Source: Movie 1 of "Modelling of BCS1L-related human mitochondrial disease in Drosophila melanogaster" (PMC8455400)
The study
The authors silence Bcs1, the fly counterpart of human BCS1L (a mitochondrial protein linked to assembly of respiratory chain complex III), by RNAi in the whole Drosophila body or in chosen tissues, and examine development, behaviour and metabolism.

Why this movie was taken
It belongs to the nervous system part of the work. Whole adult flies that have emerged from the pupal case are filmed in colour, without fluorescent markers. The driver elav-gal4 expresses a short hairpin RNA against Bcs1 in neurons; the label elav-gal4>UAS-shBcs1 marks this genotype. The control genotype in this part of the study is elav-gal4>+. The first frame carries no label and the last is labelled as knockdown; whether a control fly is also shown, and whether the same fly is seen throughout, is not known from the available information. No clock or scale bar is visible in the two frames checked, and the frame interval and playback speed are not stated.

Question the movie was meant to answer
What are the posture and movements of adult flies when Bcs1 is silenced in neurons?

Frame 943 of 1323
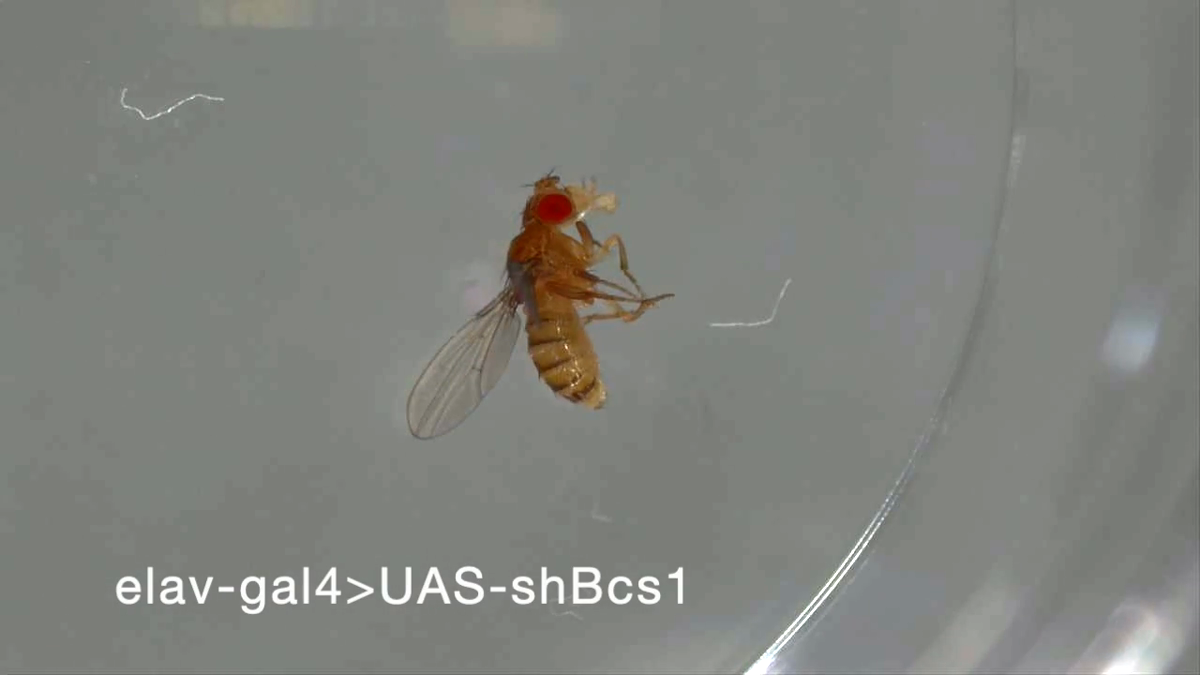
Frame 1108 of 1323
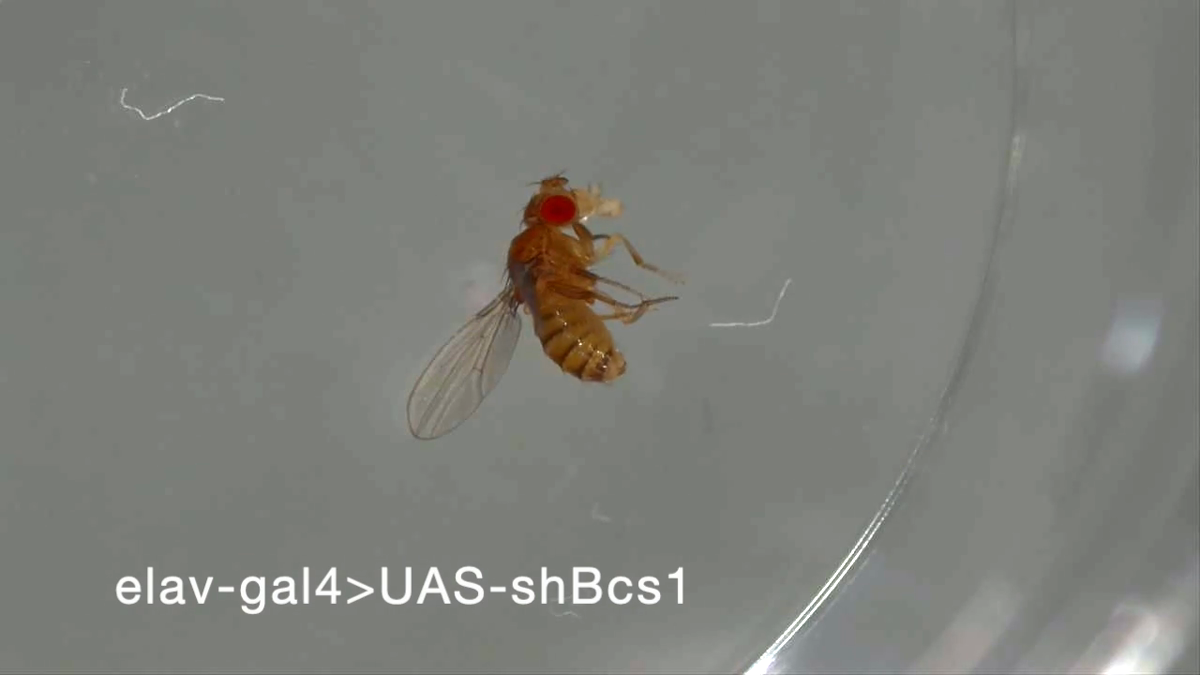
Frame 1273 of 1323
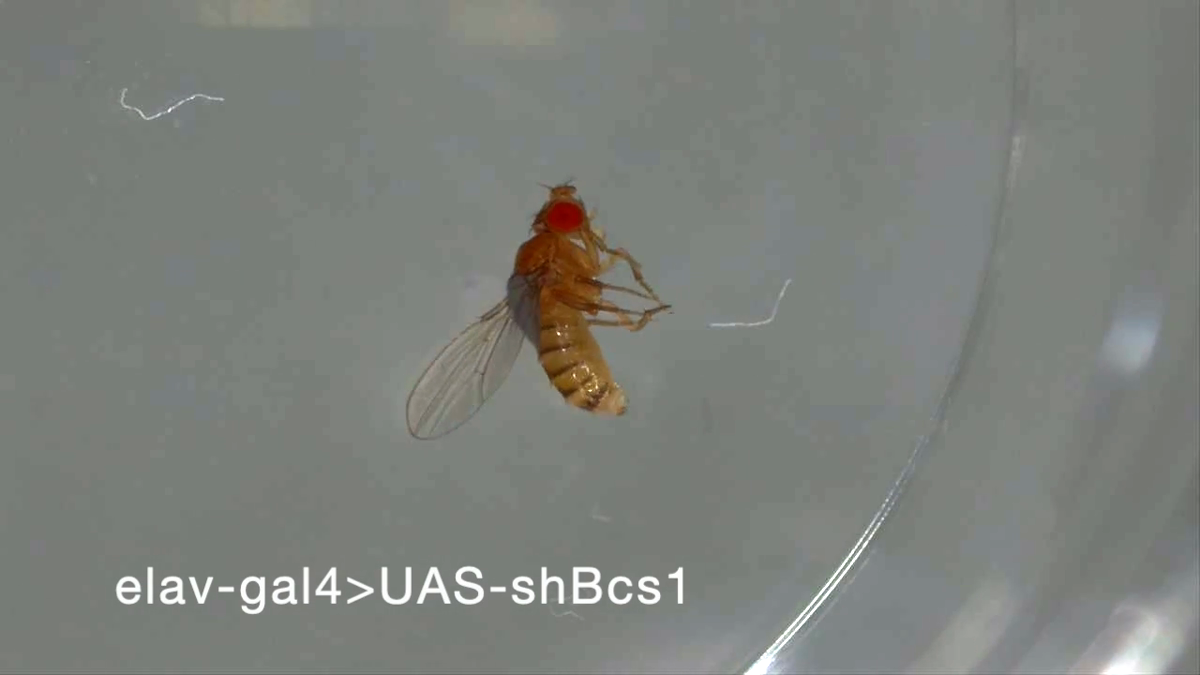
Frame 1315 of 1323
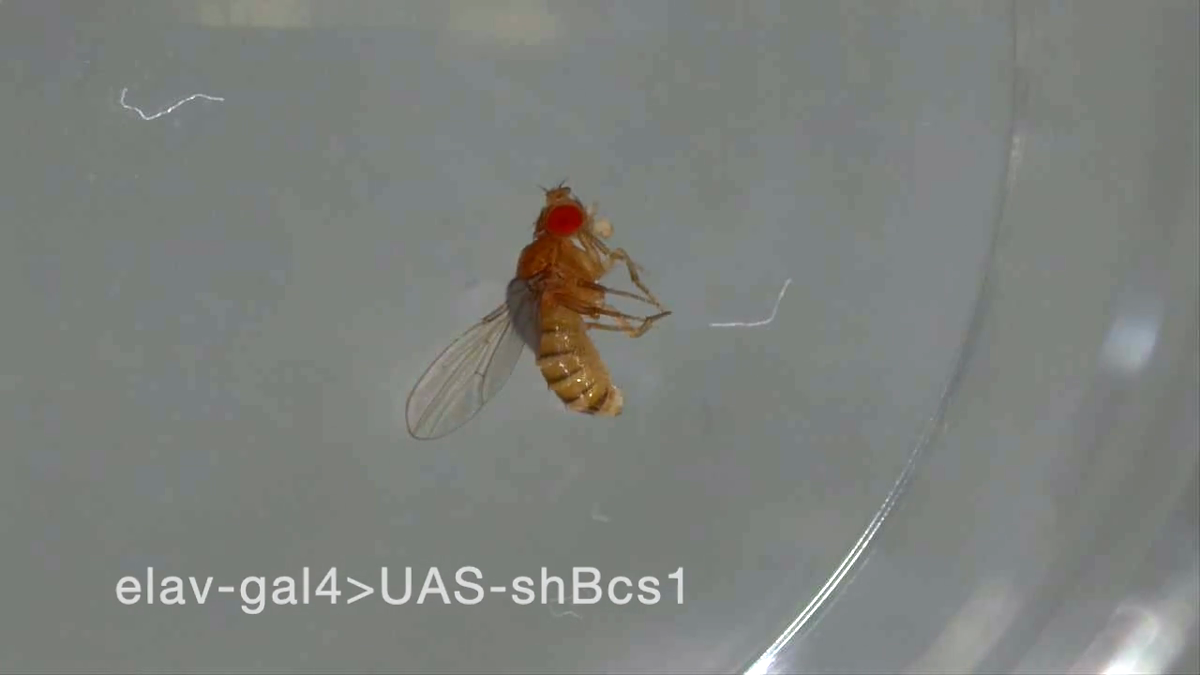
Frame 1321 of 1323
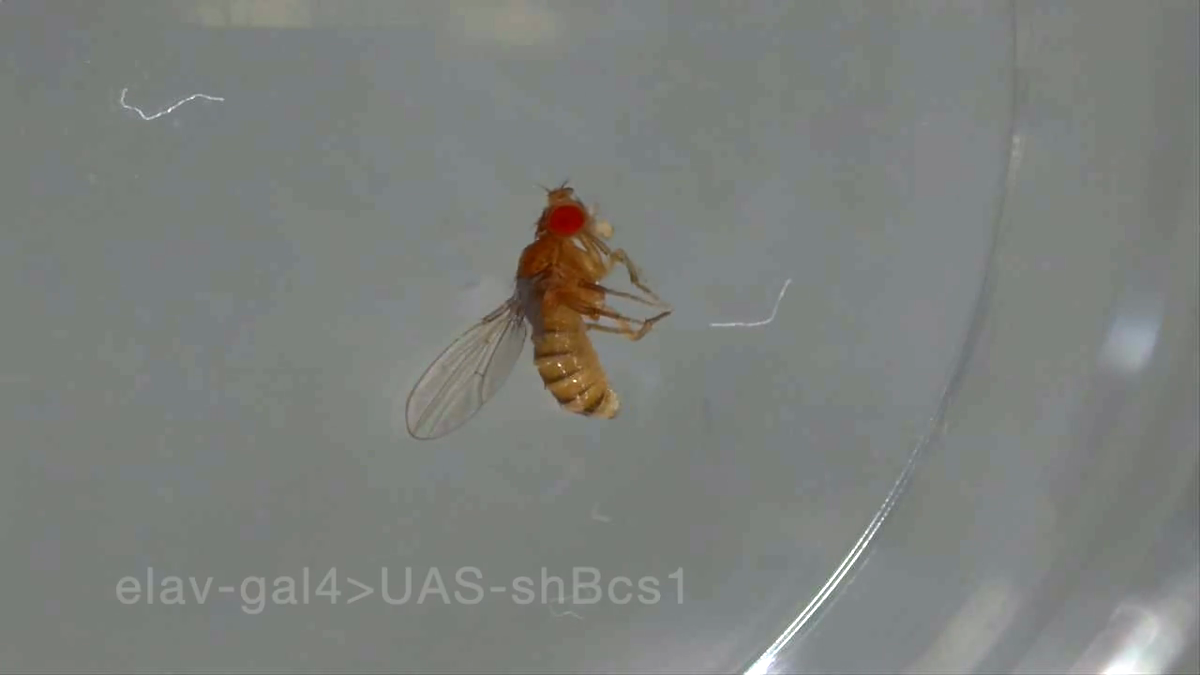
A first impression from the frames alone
One bout recruits head, forelegs and abdomen but skips the middle and hind legs between them. Frames: foreleg extension, abdominal curling, forward head movement and proboscis withdrawal overlap in one bout and then subside, while the middle and hind legs only shift slightly. The summary's 'separate parts' is therefore too simple, because several body regions become active together. Established: abdominal motor centres lie behind the middle and hind leg centres in the fused nerve cord. Inference: silence that grows with distance from the brain cannot explain the pattern, since the abdomen works strongly. Middle and hind leg circuits may be selectively weak or inhibited, or those legs may be mechanically held. Partial anaesthesia remains possible.

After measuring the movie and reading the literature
Uneven twitching in one paralysed fly, legs touching
In one of two filmed flies with low Bcs1 in their nerve cells, a foreleg and the abdomen move much more than the middle and hind legs, but those legs are not silent and their tips touch each other and the foreleg, so the film cannot show that their nerve circuits are selectively weak.

First, what cannot be tested: there is no second view, no control held on its side, no freed legs and no nerve recording. The pattern comes from one bout in one of two knockdown flies. The one mechanical test available went against my earlier reading.

The question is whether a fly with Bcs1 silenced in neurons recruits its head, forelegs and abdomen while skipping the middle and hind legs, and whether that points to failing leg circuits.

The movement is real. The dish is fixed to within 0.2 px. A foreleg springs out between frames 1048 and 1051. The abdomen curls, straightens by about 1153 and curls again; its tip covers up to 56 by 37 px, more than twice its earlier range. The head tips and the proboscis withdraws around 1150-1220. These events are staggered, so 'one bout' is loose.

The skip is only partial. With body motion subtracted, parts of the middle and hind legs move 1.6-3.0 px rms in 1141-1255, against 0.9-1.5 px for head points; in 1048-1138 the order is mixed. Foreleg and abdomen clearly move more than these legs; the head does not.

The leg tips also meet at one point until 1048, and separate abruptly three times: the foreleg about 871-880 and at 1051, an upper leg at 1129-1132. I had argued that a neighbour bowed because the foreleg's pull was released. That fails as a general account: the bow accompanies one of three separations, begins before it, and the leg was also bowed at 847-865 with the foreleg attached. The bow could be that leg's own movement. Contact is therefore seen in projection; holding is untested. The wing blade stays still while its hinge moves.

The first knockdown fly is nearly still, although its legs are spread and only partly crossing. Tangling is thus not needed for still legs. The control moves its legs and leaves the field, but is not matched for posture.

The paper reports paralysis, seizures and dystonic movements in all hatched flies and cites this movie. Figures 4 and 5 and supplementary file 1 contain no limb analysis. Another neuronal mitochondrial knockdown defines seizures as paralysis with possible limb twitching and abdominal contractions. A genuinely leg-selective deficit is known in SOD1 mutants.

The best account is general paralysis with uneven seizure-like movement, leg contact possibly contributing (about 72%). Selective middle and hind leg failure is not excluded, because the freed leg makes only a jump of about 6-8 px, but it is unsupported. What remains beyond the paper is a regional description of one bout in one fly.

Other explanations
(a) Mechanical holding as the main cause: about 12%. For: tips meet for about 280 frames, abrupt separations, wing fixed. Against: the bow precedes the foreleg release and occurs in 1 of 3 separations; the freed leg still makes no large stroke; the first knockdown fly has spread, only partly crossing legs and is still anyway.
(b) Selective weakness or inhibition of middle/hind leg circuits: about 8%. For: small motion after separation. Against: the bow and jump may be those legs' own movement; leg motion overlaps head motion; n = 1.
(c) Residual anaesthesia or chilling: about 6%. Preparation of filmed adults was not found in the passages returned; the control is also nearly still at first.
(d) Grooming-like leg contact: about 2%. No rhythmic rubbing seen.
Camera drift is excluded by the fibre.

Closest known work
PMC8455400 (opened): same flies and movie; paralysis, seizures, dystonic movements. Nearest. What is left beyond it is only a regional description of one bout in one fly.
PMC10348588 (opened): neuronal ND-75 knockdown; defines a seizure as paralysis potentially interspersed with limb twitching, wing movements and abdominal contractions. Same mix of regions; different gene, vortex-triggered.
PMC7595701 (opened): SOD1 mutants with hind-leg dragging and leg motor neuron decline; truly leg-selective, in walking ageing flies.
PMC7394922 (not opened, abstract in search): pan-neuronal COX7A knockdown locomotor defect.
PMC6288826 (opened; body-part words gave no match) and PMC11666373 (opened; one passage, not informative): bang-sensitive flies.

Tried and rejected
My first version said the silent legs were probably tangled and that foreleg release unloaded a neighbour; withdrawn as the lead claim after a check. Head moving clearly more than middle/hind legs: not supported. Same pattern in the first knockdown fly: no bout; its hind-tarsus, wing and fibre boxes lost their targets. By line profile its free hind tarsus drifts about 8 px at x=740 (y 411 to 403), so one hind leg there moved more than the head and foreleg. Eye-centroid spikes near 1171-1177 and the tip tracker at 868 are errors. The leg-follower hits at 853-865 may mix line identities and are not counted as an event. Searches on anaesthesia recovery and leg-selective paralysis gave only SOD1 as a near match. Frame rate unknown, so no speeds in seconds.

